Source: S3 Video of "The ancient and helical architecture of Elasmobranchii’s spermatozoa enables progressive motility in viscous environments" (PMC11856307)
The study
The authors film live sperm from a freshwater ray (Potamotrygon motoro), a marine skate (Raja asterias) and a shark (Scyliorhinus canicula), and test how fluid viscosity affects their motility. Each cell has a long helical head, a midpiece and a flagellum.

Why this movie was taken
It compares sperm motion in artificial seminal fluid containing different amounts of methylcellulose (MC), an inert thickener. 0% MC is the low-viscosity medium; 0.75% and above count as high viscosity (about 80, 200 and 4000 mPa·s at 0.75, 1 and 2%). Lettered clips (a to f) follow one another after a title card, with captions; in the last clip the MC percentage is printed on the image. The text points to skate in 2% MC, ray in 0%, shark in 0.75%, ray and skate in 1%, and a shark flagellum in 2%. Phase contrast, no fluorescent marker, x20 or x100 objective, 22–24 °C. Recording was at 193 or 2000 frames per second; the rate per clip, playback speed and scale are not known.

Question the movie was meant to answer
How do the head and flagellum move, and does the cell change position, in each species and medium?

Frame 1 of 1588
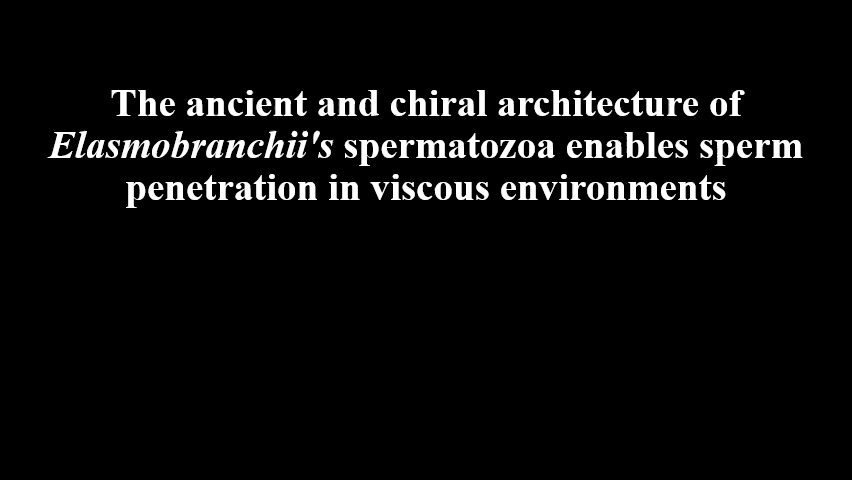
Elasmobranch sperm are long, corkscrew-shaped cells built for internal fertilisation. The head is a helical nucleus tipped by an acrosome, the midpiece carries the mitochondria, and the flagellum is driven by dynein motors that slide axonemal microtubules using ATP. In other work on shark and ray sperm, paired columns run along the axoneme and the flagellar wave can be helical, so the whole cell can rotate about its long axis. At this scale inertia is negligible, and a cell advances only if its motion pushes asymmetrically against viscous drag. A rotating rigid helix could in principle convert spin into forward thrust, probably more effectively in a thick polymer solution that resists slippage, much as a screw needs something to bite into. Fluids in the female tract are probably viscous, and methylcellulose imitates that load without supplying a chemical signal.

The clips will therefore test whether head rotation and flagellar beating produce displacement in thin and thick media, across ray, skate and shark. No cell is visible yet: this frame is a title card, and its statement that chiral architecture enables penetration of viscous environments is the authors' conclusion. The motile state of the sperm remains unknown until the first clip.

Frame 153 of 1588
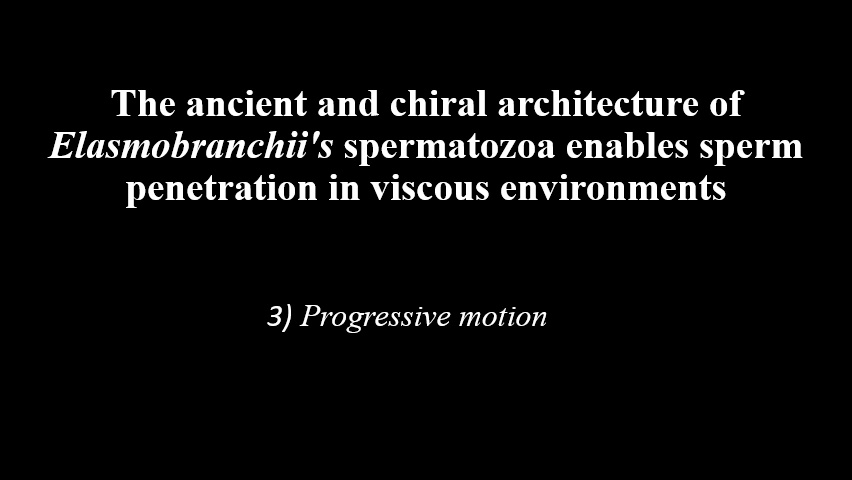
No sperm cell has appeared yet; the only addition is the section heading "Progressive motion", so this interval says nothing about how the cells behave. The heading does name the property to judge. A progressive sperm gains net distance along its own axis, whereas a sperm can be fully active, with dyneins bending the flagellum and the head spinning, yet stay in place because its forward and backward pushes on the fluid cancel or its grip on the fluid is too weak.

In each clip, then, beating or rotation will show only that the axoneme is powered. Progression will need the head to move steadily relative to neighbouring cells or fixed debris, since bulk flow could carry even an inactive cell along. The heading is the authors' label, and whether progression depends on viscosity remains to be seen.

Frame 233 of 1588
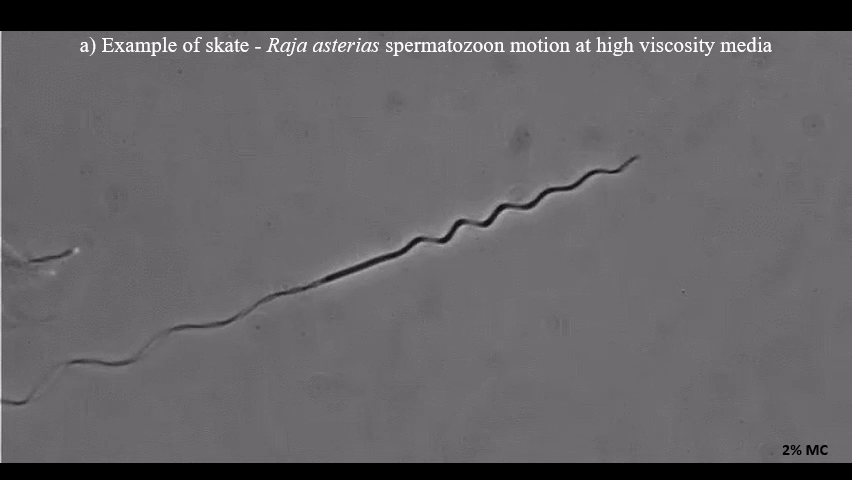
A skate sperm now lies in 2% MC, about 4000 mPa·s and thousands of times thicker than water, with its head, midpiece and flagellum held along nearly one axis. The head makes about five turns, deeper near the midpiece and shallower toward the tapered tip, where the acrosome should sit. This shape comes from the condensed nucleus, so the head probably turns as a stiff screw rather than bending actively. The straight, thicker midpiece behind it would couple flagellar torque to the head.

The flagellum carries long, gentle bends whose stretches alternate between sharp and faint. This suggests that they leave the focal plane, as a helical wave would, although one still image cannot prove it.

This first view of the cell shows neither rotation nor progression. If the cell screws forward, the head's turns should appear to travel along it while the tip advances relative to the partly visible object behind it, possibly another sperm.

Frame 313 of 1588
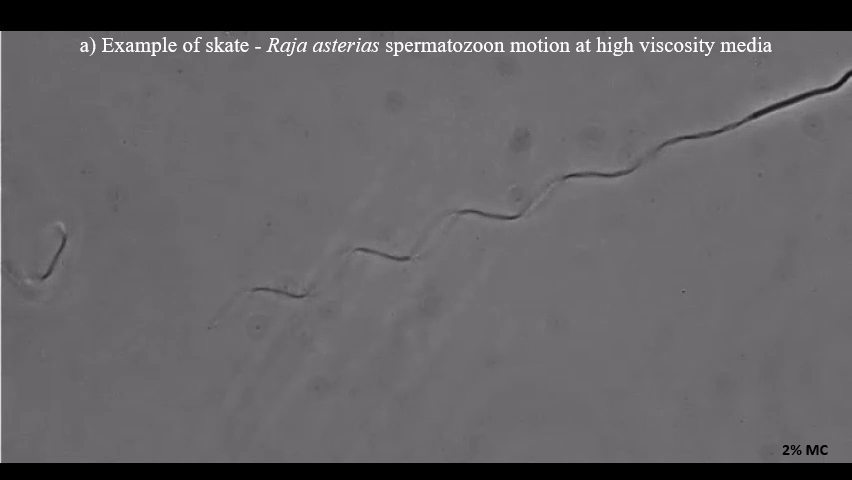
The skate sperm screws forward through 2% MC, its helical head rolling as it advances. It covers about 1.4 head-plus-midpiece lengths, and nearly the whole head leaves view while debris nearby stays put, so bulk flow is not carrying it.

The flagellum's bends slip back by only a few percent of the distance the cell gains, while the cell slides along their path. In the cell's own frame, waves therefore travel from midpiece to tail tip at almost exactly the swimming speed. Unless whole waves were missed between frames, the medium, a polymer network, probably resists sideways motion strongly enough for dynein-driven bends to grip it.

The head's turns do the same. They run tailward along the head only about 8% faster than the cell advances, so the nucleus turns about once for each helical pitch it gains. That slight excess fits a screw that is driven and pushes fluid backward, more than one turned passively as it is dragged along, though its share of the thrust remains unclear and this projection does not show its handedness. The alternating sharp and faint stretches of flagellum persist, supporting a three-dimensional wave. The neighbouring curved object reorients but gains little ground; if it is a sperm, activity alone does not guarantee progression.

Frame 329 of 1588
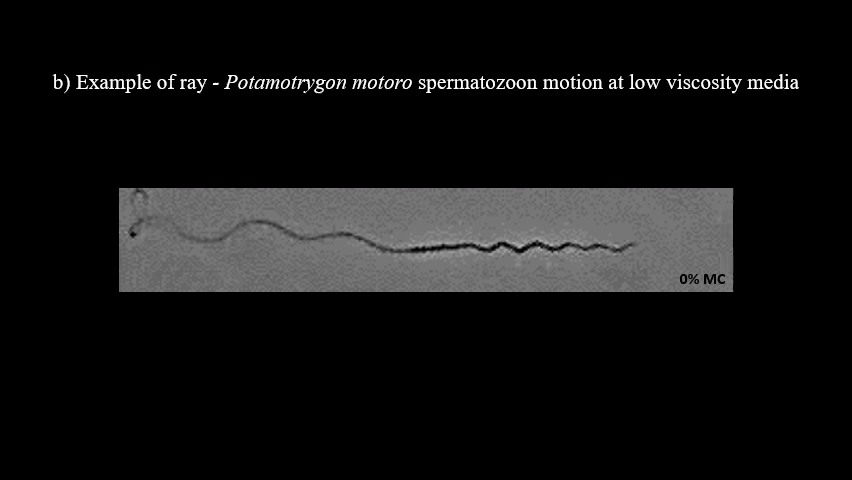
A new clip replaces the skate with a ray sperm in 0% MC, so this is a starting posture and not a response to the change of medium. The ray's nucleus forms a helical head of about five turns, deepest mid-head and shallower toward the tip, joined to a nearly straight midpiece that could pass flagellar torque to it.

Behind the midpiece, the flagellum holds about two and a half smooth waves, each spanning roughly three head turns. Dynein-driven sliding probably maintains them, although one still cannot show that they travel. This part stays evenly in focus, unlike the skate's alternating sharp and faint stretches, so its wave may be flatter, but a lower-power objective would also hide depth. The distal flagellum fades and then ends at a dark spot beside a detached-looking curl. It probably leaves the focal plane there, with the spot a stretch seen end-on, although a particle stuck to the tail could look the same.

Thin fluid gives each bend less drag to overcome but also less to push against, so what matters now is whether this cell gains ground or slips.

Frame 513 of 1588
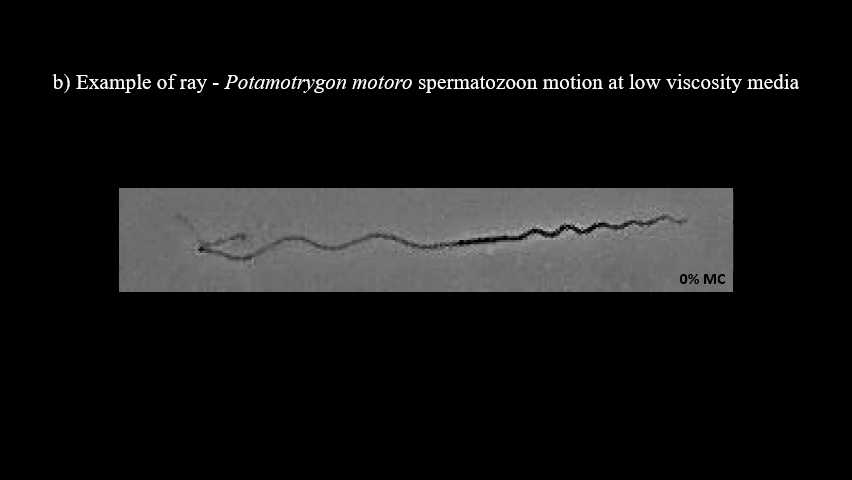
The ray sperm swims head first in 0% MC, but its grip on the thin fluid looks much poorer than the skate's in 2% MC. Its head and midpiece advance together by only about a fifth of their combined length, or roughly half a flagellar wavelength, while the bends behind them repeatedly change place. Small specks in the field stay put, so drift does not explain the gain unless they lie on the optics. The waves therefore probably slip backward through the fluid, though the sampling is too coarse to count beats, and unknown playback rates rule out a speed comparison.

The head tilts from side to side as the flagellum beats, and its tip fades at times, suggesting out-of-plane wobble. Its turns also change sides within a few frames while the cell gains only a small fraction of one turn's length. This fits fast rolling of a helical nucleus that converts little of its spin into travel, but the sense of the roll is not resolved.

The distal flagellum hooks, loops and reopens, so it probably bends more freely under this light load. Dark spots come and go along it, sometimes two and sometimes none, mostly where it curls sharply or seems to break. They are therefore probably stretches of flagellum seen end-on as it leaves the focal plane, which means that this wave is three-dimensional as well.

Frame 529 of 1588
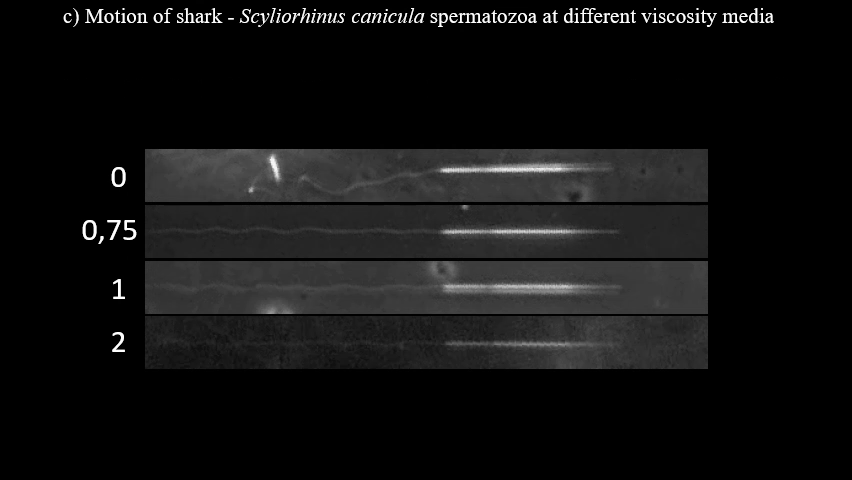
Four shark sperm now appear side by side in 0, 0.75, 1 and 2% MC, so they show how different cells hold themselves under different loads and not how one cell adapts. The flagellum in 0% MC makes deep, wide bends and hooks back near its far end, much as the ray's did in thin fluid. In 0.75 and 1% it runs nearly straight behind the midpiece, with shallower, more closely spaced waves. Greater drag probably limits how far dynein sliding can bend the axoneme, as known from other sperm in viscous media. At 2% the flagellum is too faint to judge.

The shark's head looks almost rod-like beside the ray's open corkscrew. The fine, regular serrations, clearest in 2%, suggest a shallow, tightly wound helix, which would offer smaller turns for gripping fluid. The fainter tapered tip probably includes the acrosome.

The similar head positions look like an alignment for comparison, and neither rotation nor progression is shown yet.

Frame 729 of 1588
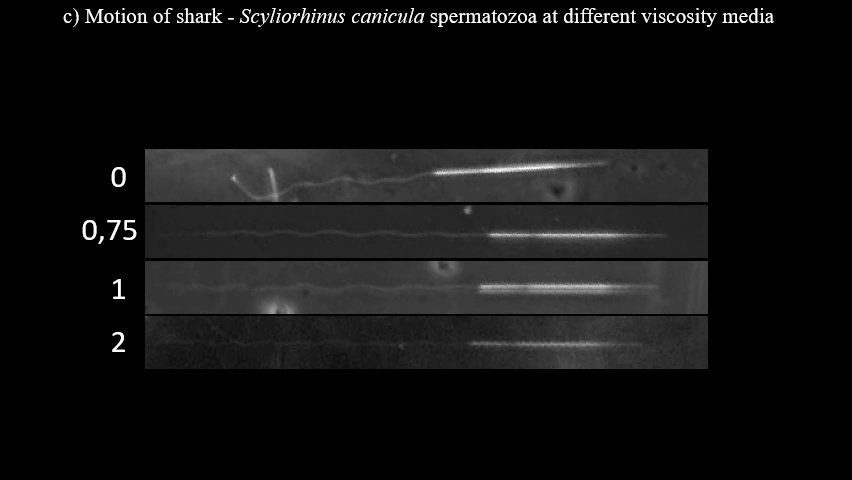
Shark sperm progress in all three thickened media, while the cell in 0% MC stays active but gains no clear ground. Its flagellum re-forms broad bends and a distal hook and its head rocks, yet its slight retreat matches the nearby particles, so it is probably drift. The dynein motors are clearly powered; the bends probably slip through thin fluid and waste thrust on yaw. The hook lies against a bright rod-like object, so partial snagging is also possible.

In thick media the heads glide steadily along their axes past almost stationary debris, by about a quarter of the head-plus-midpiece length at 0.75%, a fifth at 1% and an eighth at 2%. If playback rates match, a roughly 50-fold rise in viscosity only halves the advance. A likely reason is that drag slows the beat but improves grip and suppresses yaw: the 0% head swings through about 7 degrees, while these heads hold their line. The 1% head looks doubled, from either optics or a paired cell. The head's fine serrations are too closely spaced to show rotation at this sampling.

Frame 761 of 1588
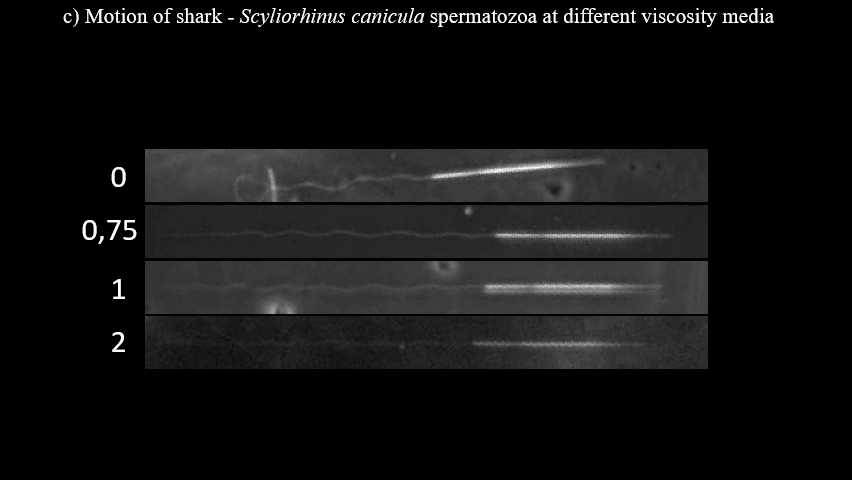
The shark sperm keep the same ranking over this short stretch, with steady cruising in all three thickened media and activity without gain in 0% MC. Relative to fixed debris, the heads advance about 4% of the head-plus-midpiece length at 0.75%, 3% at 1% and 2% at 2%. These small, steady steps roughly match each cell's earlier pace, as expected where thrust balances drag at every moment and nothing coasts.

In 0% MC the flagellum curls its open distal hook into a nearly closed loop, while the head rocks back and forth and the cell slips back about as far as a nearby particle. Dynein-driven bending therefore continues, but low drag probably lets the distal axoneme over-curl, and much of the work goes into yaw. The loop still lies against the rod-like object, so snagging remains possible and this cell alone cannot prove that thin fluid prevents progression. Head rotation remains unresolved.

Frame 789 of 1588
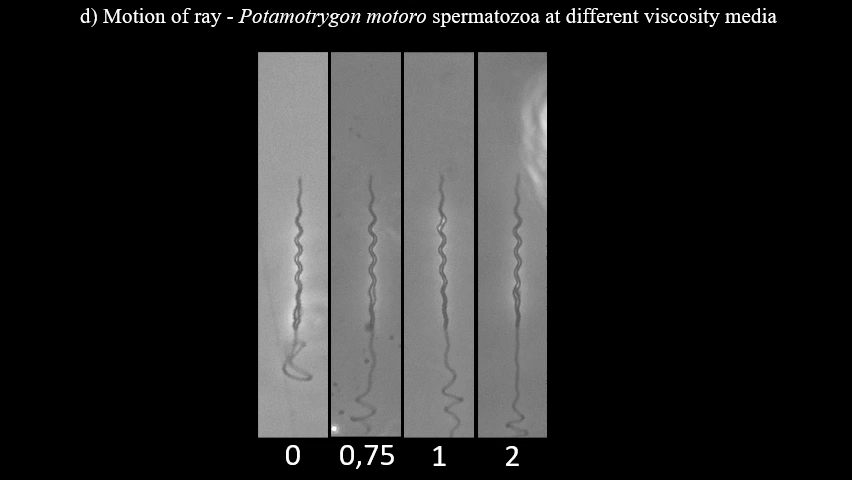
Four ray sperm now replace the sharks, and their flagella bend in different regions in different media. In 0% MC the flagellum folds into a tight loop just behind the midpiece, perhaps an over-curled bend in thin fluid, although a coiled or damaged flagellum could look the same. In 0.75 and 1% it leaves the midpiece fairly straight and bends deeply farther back; in 2% the straight stretch is longest, with compact bends only near its visible end. Viscous load probably restrains the proximal axoneme while dynein bends build toward the tail, as in human sperm in methylcellulose. Those deep bends weaken my view that drag simply flattens the wave. The similar corkscrew heads suggest a stiff nucleus; movement remains untested.

Before this switch, the thickened-medium sharks barely advanced, and the 0% panel cut to a sperm-free field and back, so that cell's position jump is an edit, not swimming.

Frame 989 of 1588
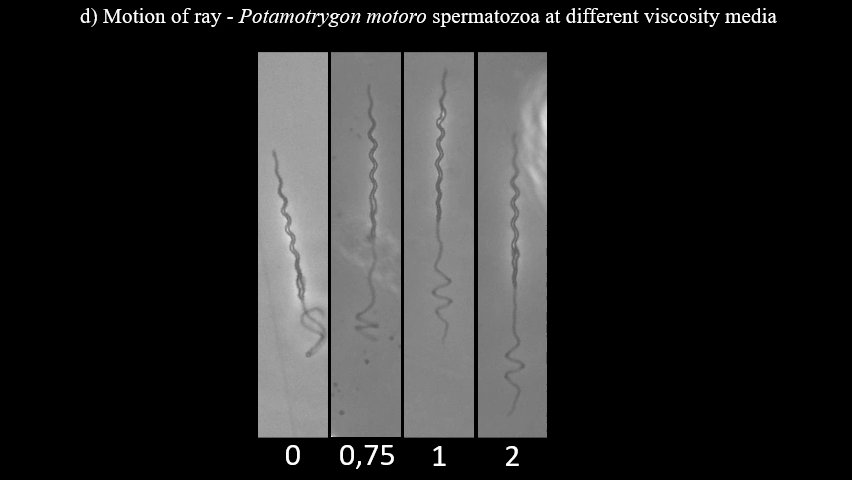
The ray sperm convert flagellar bending into steady forward travel in all three thickened media, but the 0% MC cell gains little. Heads advance about 0.6 of the head-plus-midpiece length at 0.75%, 0.7 at 1%, a quarter at 2% and under a fifth at 0%. Fixed debris supports swimming at 0.75 and 2%, and a faint smudge ahead of the 1% cell also holds still. If playback rates match, moderate load suits these cells best: thicker fluid probably improves the flagellum's grip until drag slows the beat.

The 0% flagellum keeps reshaping its loop, so dynein is active and a passively coiled, dead tail is unlikely. Its push is poorly aligned, and the cell veers to one side by about 10 degrees; drift may contribute.

The heads roll as they advance. Their turns run tailward in all three thickened media, the sense in which a screw drives fluid backward, and a split-looking flare at one place on the 1% head swings from side to side in step. In 2% the turns stay nearly fixed in the medium, as in a screw that hardly slips; in 1% they move back about twice as fast as the cell advances, so roughly half of each turn slips. In 2% the bends now begin nearer the midpiece, so my ranking of straight proximal stretches by viscosity partly reflected beat phase.

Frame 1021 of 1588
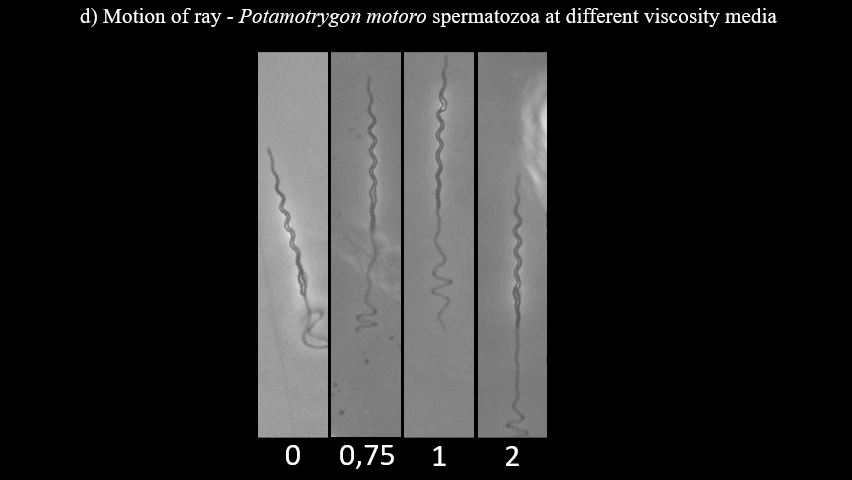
The ray sperm keep swimming head first in the thickened media, and the 0% MC cell still gains little, but three of the panels hold still from about a third to midway through this stretch, so only the first part can be read as behaviour. Against nearly fixed debris, the 0.75% cell advances about 6% of its head-plus-midpiece length, and the 1% cell gains about 9%. The 2% cell, whose panel keeps running, creeps forward by about 4%, then appears to drop back by a quarter of that length, but it resumes its opening position and flagellar shape together, so the clip has restarted and the cell has not reversed.

In 0% MC, the flagellum opens from a crossed loop into a wide hook while the head turns another 2 to 3 degrees off course. Dynein activity therefore continues, but the lopsided bend probably spends much of its thrust on turning.

The flare on the 1% head keeps its place along the nucleus as it crosses from one side to the other, then stops when the panel stops. Together with the tailward run of the head's turns, this supports rolling of a helical nucleus about its long axis; the handedness remains unresolved.

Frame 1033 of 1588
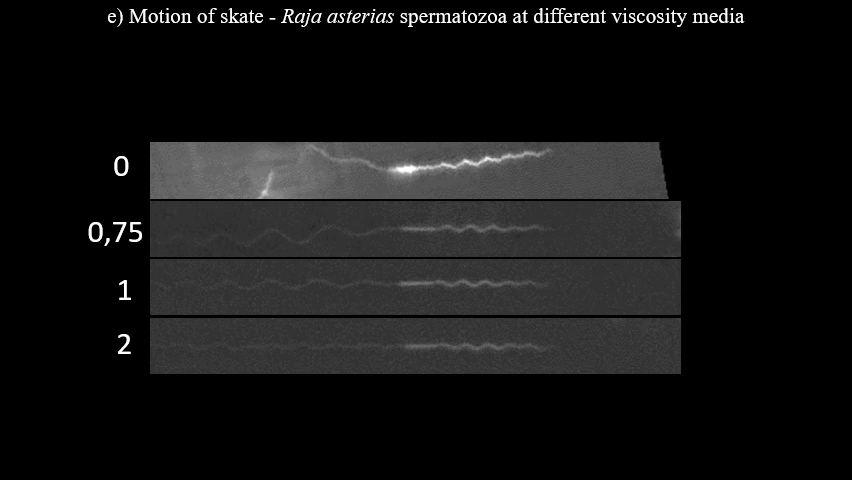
Four skate sperm replace the rays, and their flagellar waves flatten as the medium thickens. At 0.75% MC the flagellum swings through broad bends, at 1% these are roughly half as deep, and at 2% it runs almost straight behind the midpiece, as expected if viscous drag limits how far dynein sliding can bend the axoneme. This revives the drag-flattening idea for skate, though the ray's deep bends suggest the response differs between species. Faint contrast may hide some of the wave at 2%, and one still captures only one phase of each beat.

In 0% MC the flagellum leaves the midpiece at an angle to the tilted head, so its thrust may be less well aligned, but that panel's slanted edge suggests the image was rotated, making heading unreliable. All four heads keep a similar corkscrew, so load does not visibly deform the nucleus here. It is not rigid under every load, however: in another film from this study, ray, skate and shark heads buckle in 1 to 2% MC. The cells' matched positions look like a prepared starting alignment; progression and rotation are untested here.

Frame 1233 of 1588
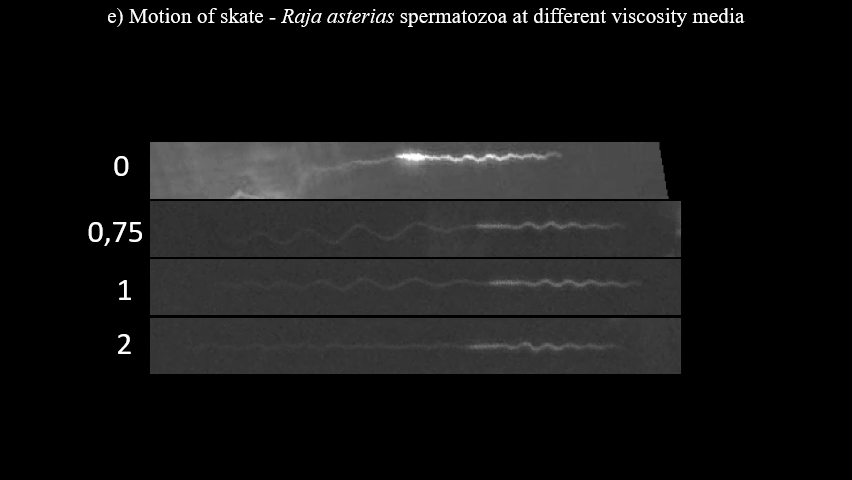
The skate sperm swim head first in all three thickened media, while the 0% MC cell mostly turns. The heads advance about 0.5 of the head-plus-midpiece length at 0.75%, 0.6 at 1% and 0.45 at 2%, at a fairly steady pace once the clip leaves its opening pose. The bright object ahead of the 0.75% cell stays put, arguing against drift there.

The heads also roll, and their turns run tailward, the sense in which a screw drives fluid backward. At 2% the turns stay almost fixed in the medium, so one rotation carries the cell nearly nine tenths of a pitch; at 1% it carries about half a pitch, and at 0.75% about a third. Thicker fluid therefore gives the spinning head a better bite. If playback rates match, this probably helps explain why the skate loses little ground across this viscosity range, with better grip offsetting slower spinning. Flagellar waves remain deep at 0.75%, about half as deep at 1% and barely visible at 2%, so the graded flattening was not just beat phase.

In 0% MC, the flagellum swings to the opposite side of the midpiece and the head pivots about 7 degrees, gaining only about 5%. Dynein is active, but its lopsided bend mainly produces yaw; slower playback could also contribute.

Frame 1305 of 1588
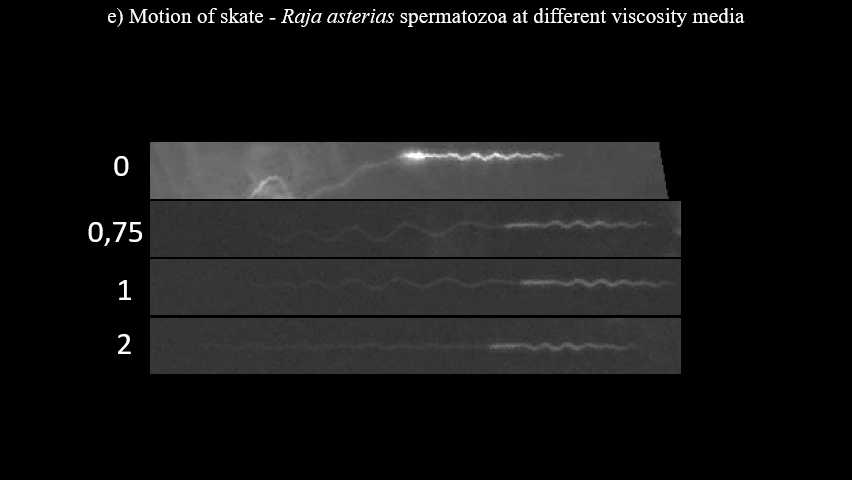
The skate sperm in thickened media keep threading forward along nearly fixed paths until their panels stop just before the end. Heads advance about 0.2 of the head-plus-midpiece length at 0.75 and 1% MC, and nearer 0.13 at 2%. At 0.75%, the cell gains about half a flagellar wavelength while its existing bends slip back by about a quarter of that gain and a new bend forms behind the midpiece. In the cell's frame, waves therefore run tailward somewhat faster than the cell swims. At 1% the slip is nearer a third; at 2% the wave is too faint to track. Both flagella slip more than the skate's in the first 2% clip, as expected if a thinner medium holds the bends less firmly.

In 0% MC, the proximal flagellum steepens and an arch, probably its distal part curling back, rises beside it. The head gains only about 2% and barely turns, so my earlier "mainly yaw" overstated a passing pivot. Because this flagellum reshapes slowly and smoothly, and its image contrast differs, slower playback remains a real alternative to poor propulsion.

